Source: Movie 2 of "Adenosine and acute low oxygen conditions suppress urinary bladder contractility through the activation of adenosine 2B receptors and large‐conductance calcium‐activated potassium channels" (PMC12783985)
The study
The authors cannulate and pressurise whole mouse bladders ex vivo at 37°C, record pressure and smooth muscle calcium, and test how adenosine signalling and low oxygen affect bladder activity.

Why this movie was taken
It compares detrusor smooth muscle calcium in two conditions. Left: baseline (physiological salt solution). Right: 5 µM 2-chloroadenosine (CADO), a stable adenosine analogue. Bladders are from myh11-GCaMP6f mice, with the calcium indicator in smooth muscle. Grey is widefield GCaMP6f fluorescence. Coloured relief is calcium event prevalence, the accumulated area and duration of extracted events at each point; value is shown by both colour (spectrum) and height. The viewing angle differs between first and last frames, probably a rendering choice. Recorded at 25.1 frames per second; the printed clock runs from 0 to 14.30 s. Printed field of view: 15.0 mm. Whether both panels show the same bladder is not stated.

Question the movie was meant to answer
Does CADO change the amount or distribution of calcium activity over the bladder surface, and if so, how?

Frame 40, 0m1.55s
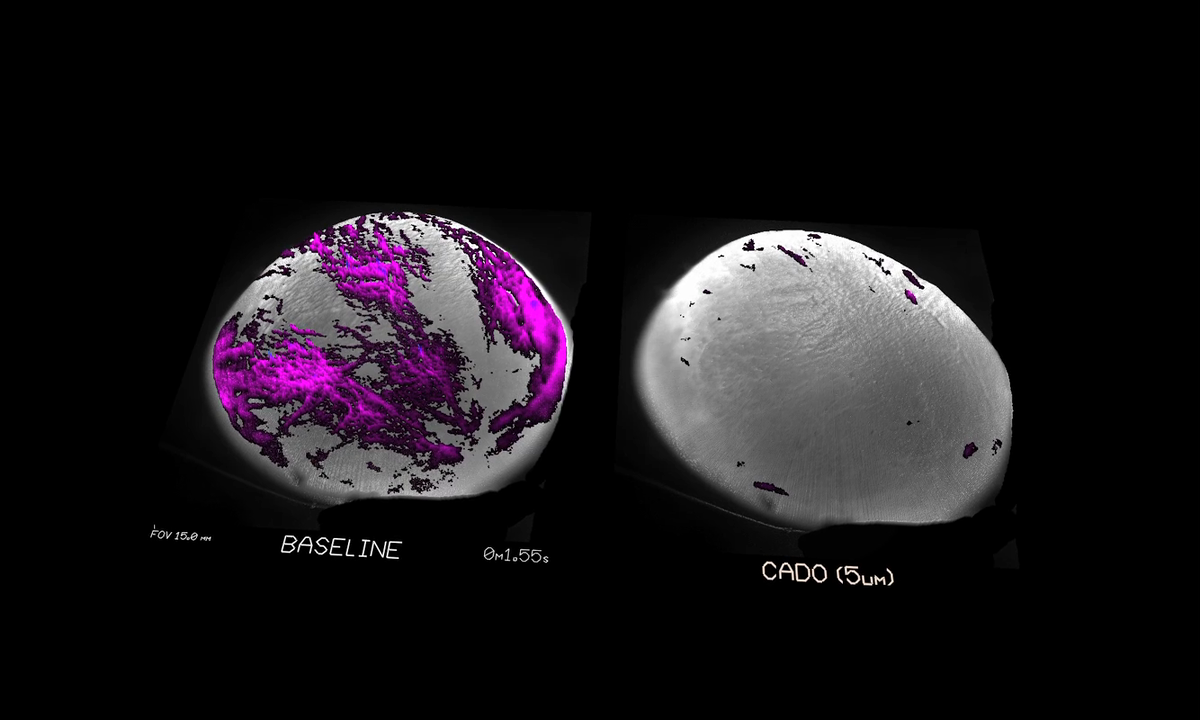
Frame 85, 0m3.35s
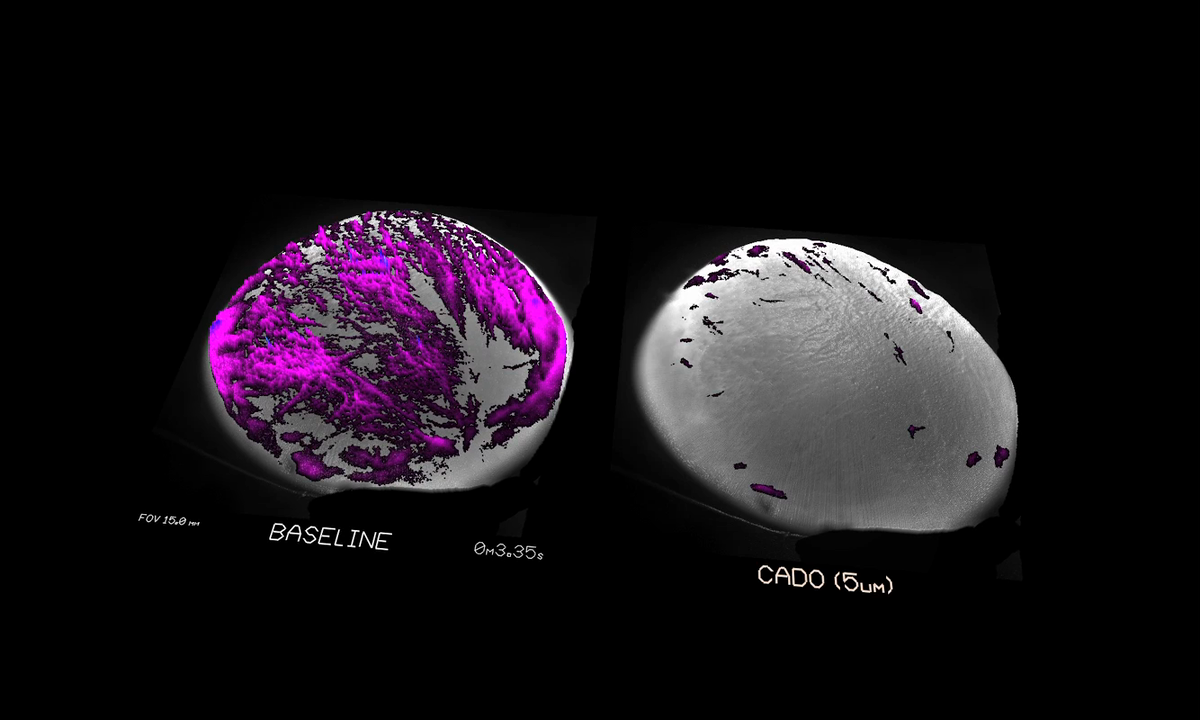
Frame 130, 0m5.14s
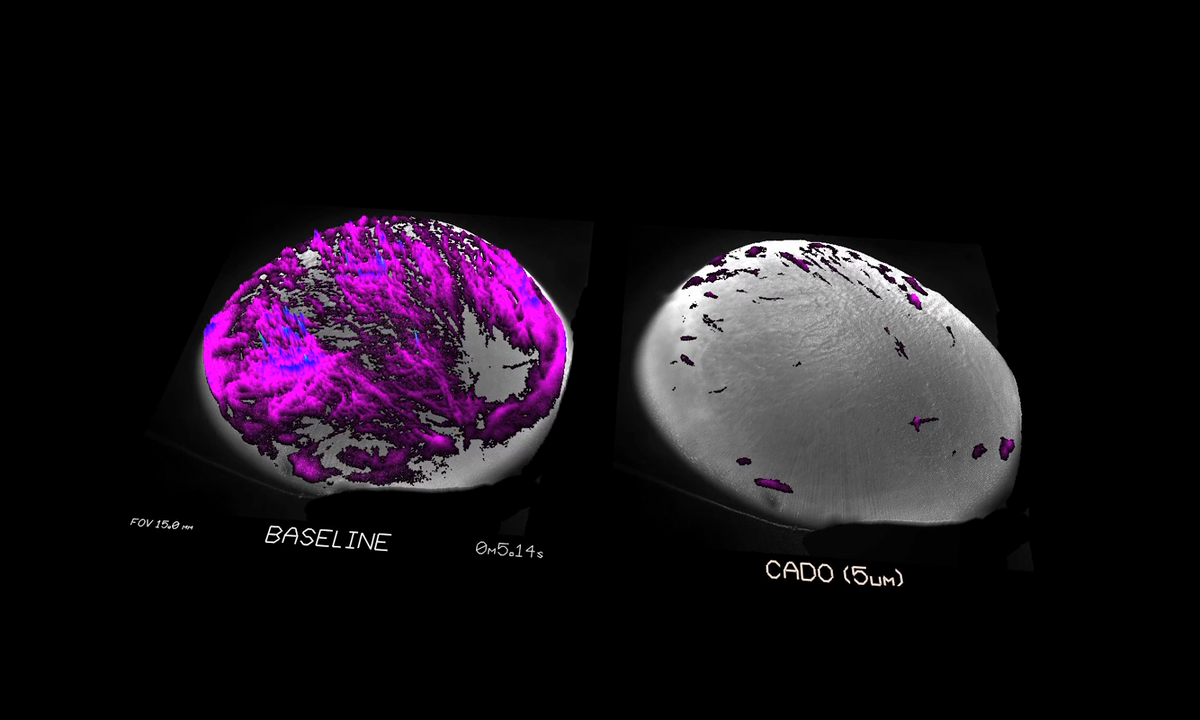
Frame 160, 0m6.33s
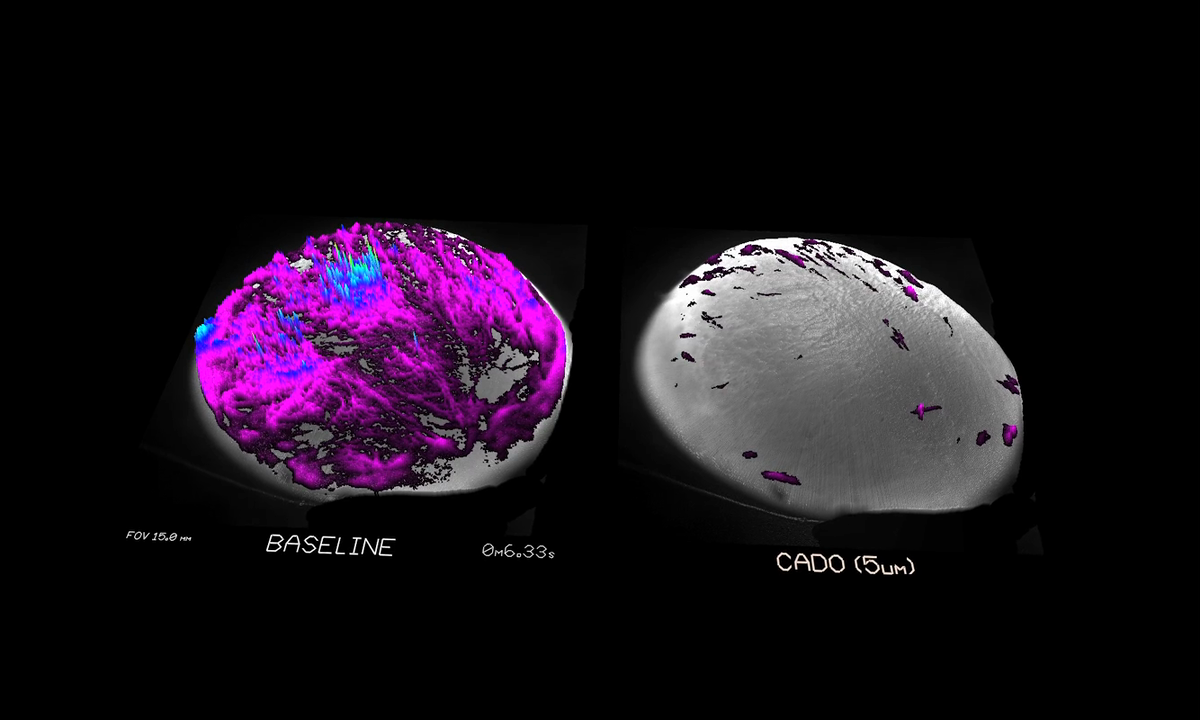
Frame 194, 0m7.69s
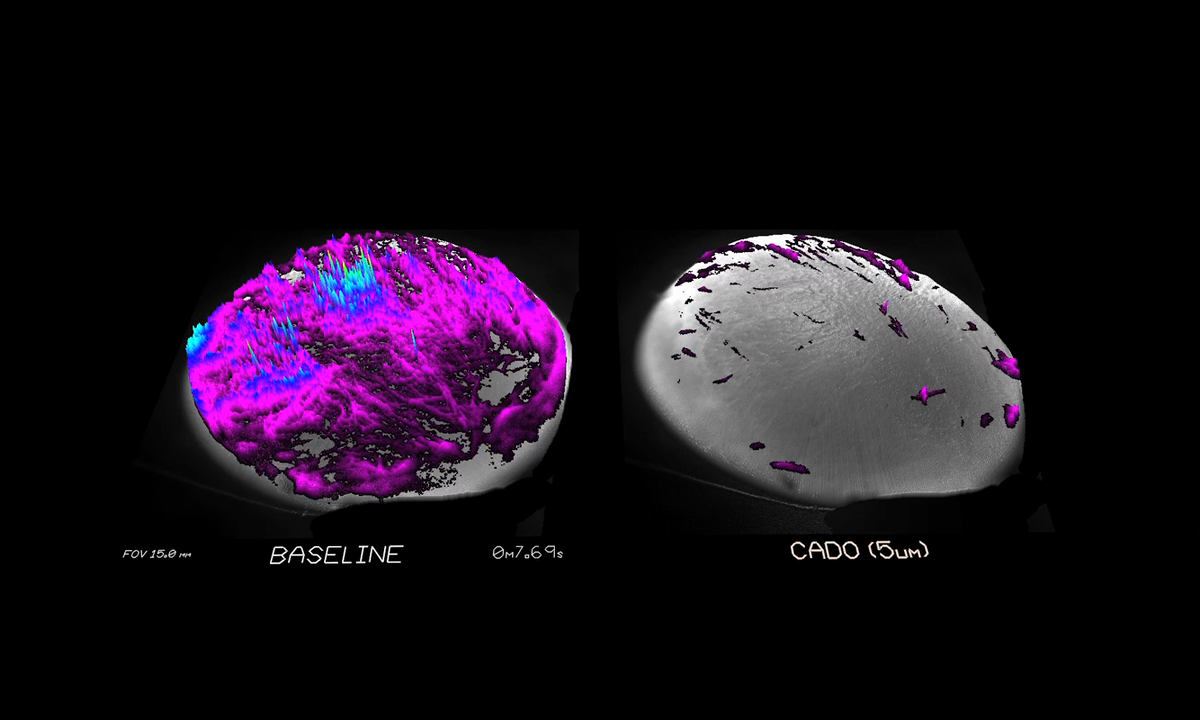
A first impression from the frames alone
Inner flank keeps a near-constant interval although the excitation enters from different directions. Seen in frames (earlier notes): the inner left flank fires at about 0.6, 4.2, 7.7 and 11.0 s and restarts after 14.1 s. The 7.7 s round comes in from a lower-rim patch, whereas the 4.2 and 11.0 s rounds come from the outer or upper flank. Inference: if timing holds while the route changes, the inner flank's own recovery may gate the rhythm, with neighbours only delivering the trigger. A fixed pacemaker with a fixed path fits less well. A circulating wave with a variable path remains possible. There are only about four full cycles.

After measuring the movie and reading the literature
Bladder patch refires while wave direction changes
In one resting mouse bladder, a patch of muscle refired every three to four seconds even though one of four later waves crossed its middle in the reverse direction, but the patch was no more regular than its neighbour and nothing shows that it sets its own rhythm.

Bladder muscle at rest fires in patches and short waves. The first reader saw, in a cumulative map, one patch firing at a steady interval although waves reached it by different routes, and proposed that the patch's own recovery sets the rhythm. The tests that this needs came out against it or could not be run.

A cumulative map is a poor clock, but another supplementary file shows the same recording with instantaneous events and raw fluorescence (r = 0.96). I registered its panels to remove camera motion.

The firing times hold: peaks at 0.68, 3.67, 7.61 and 10.88 s, and rising again at the end. A change of direction is real in 1 of 4 usable rounds: rounds 2 and 4 run left to right, whereas in round 3 the middle is crossed right to left and a second front runs the other way below it. The lower rim fires after the patch and is not the source. Raw fluorescence shows round 3 only weakly.

The steadiness does not stand out. Three usable intervals (3.94, 3.07, 3.82 s) vary by about 13%, against 9% in the lower outer flank and 20% in the mid outer flank (p = 0.28). The lower outer flank starts before the patch in 4 of 4 rounds, close to the reader's own refutation.

One front at 5.2-6.6 s failed to enter after 1.6-2.0 s of rest, where later entries at the same strips had longer rest. I therefore tested all arrivals. Below 1.5 s rest few succeed, in the patch (1 of 10) or elsewhere (21 of 100); from 2 s most do (58 of 71; 232 of 369). But 9 of 19 succeeded in the patch after 1.5-2 s, 13 of 71 failed after 2 s or more, and rest predicted success no better than it does for random times. These counts come from a handful of waves and are not independent. A short recovery common to the tissue fits; a rhythm set by this patch is not shown.

The article does not analyse regional intervals. Its peer-review file already shows six successive waves with different patterns and haphazard timing and names refractoriness, plus a removed radial map of repeated bouts. This is one more example of that variability. No independent bladder could be tested. The mechanism is untested; the authors' 80 s recordings, about 20 cycles each, could decide it.

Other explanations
1. The patch's own recovery sets the rhythm (first reader). For: a front at 5.2-6.6 s on outer and upper flank failed to take the core; at x136-152 rest was 1.6 s at that failure against 2.3-2.9 s at four successes; at x120-136, 2.0 s against 2.15-3.35 s. Against: one failed front; in the cell-by-cell test 9 of 19 core arrivals succeeded after 1.5-2 s and 13 of 71 failed after 2 s or more, including 2.31-2.35 s failures at 13.5 s; rest separates core success from failure with AUC 0.62-0.74 over settings, no better than random times in the same recording (0.67-0.72). So rest predicts little beyond the rhythm itself. Interval not steadier than neighbour. About 10%.

2. Pacemaker in the lower outer flank. For: precedes core in 4 of 4 rounds, CV 0.09. Against: right-to-left middle crossing in round 3. About 10%.

3. Bundle boundary or decremental conduction between upper and inner flank. For: the round-3 front slows near y106-118. Against: rounds 4 and 5 cross the same line. Can act with 1; not separable.

4. Circulating wave. No closed loop seen in the activation maps, but only one face is imaged. About 5%.

5. Artefact. Against: registered events, movement particles separated by the authors, raw fluorescence rises. For: flickering extraction in the first 15 frames and weak raw signal in round 3. About 3%.

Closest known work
Nearest: PMC12783985 peer-review file (opened; pages 17-19). Same group and preparation; varying wave patterns, haphazard timing, refractoriness named. What is left as new: only the description that one region was crossed in opposite directions in successive rounds while its interval stayed within 3.1-3.9 s (3 intervals, 1 bladder).
PMC6335571 (opened, passages): isolated rat bladder; local contractions start, spread and dissipate. Movement, not calcium; no interval or recovery test in the passages read.
PMC13134435 (opened, passages): review; no coordinated regular bladder contractions, but tissue-level rhythmicity and gap-junction spread of action potentials. No regional gating in the passages read.
PMC6158746 (not opened, search abstract only): syncytial detrusor and action potential shape.

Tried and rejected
Arrival-versus-rest test over the whole surface, 9 settings of threshold and window: rest-success AUC 0.61-0.64 overall and 0.62-0.74 in the core, against 0.67-0.72 for random times; rejected as support for gating special to the patch. Replication from cumulative maps failed its positive control: 2.92 s, CV 0.35 against about 3.6 s, CV 0.13 from extracted events. Coloured area and frame difference on the main movie were dominated by camera motion and accumulation. Per-pixel minimum intervals were contaminated by broken detections. Plane fits for rounds 1, 3 and 5 had R2 0.10-0.41, so headings came from activation tables. Sub-box CV of 0.01 rejected as selected from 80. Lower rim as source of the 7.7 s round rejected on timing. First registration gave undefined values after the template; fixed.

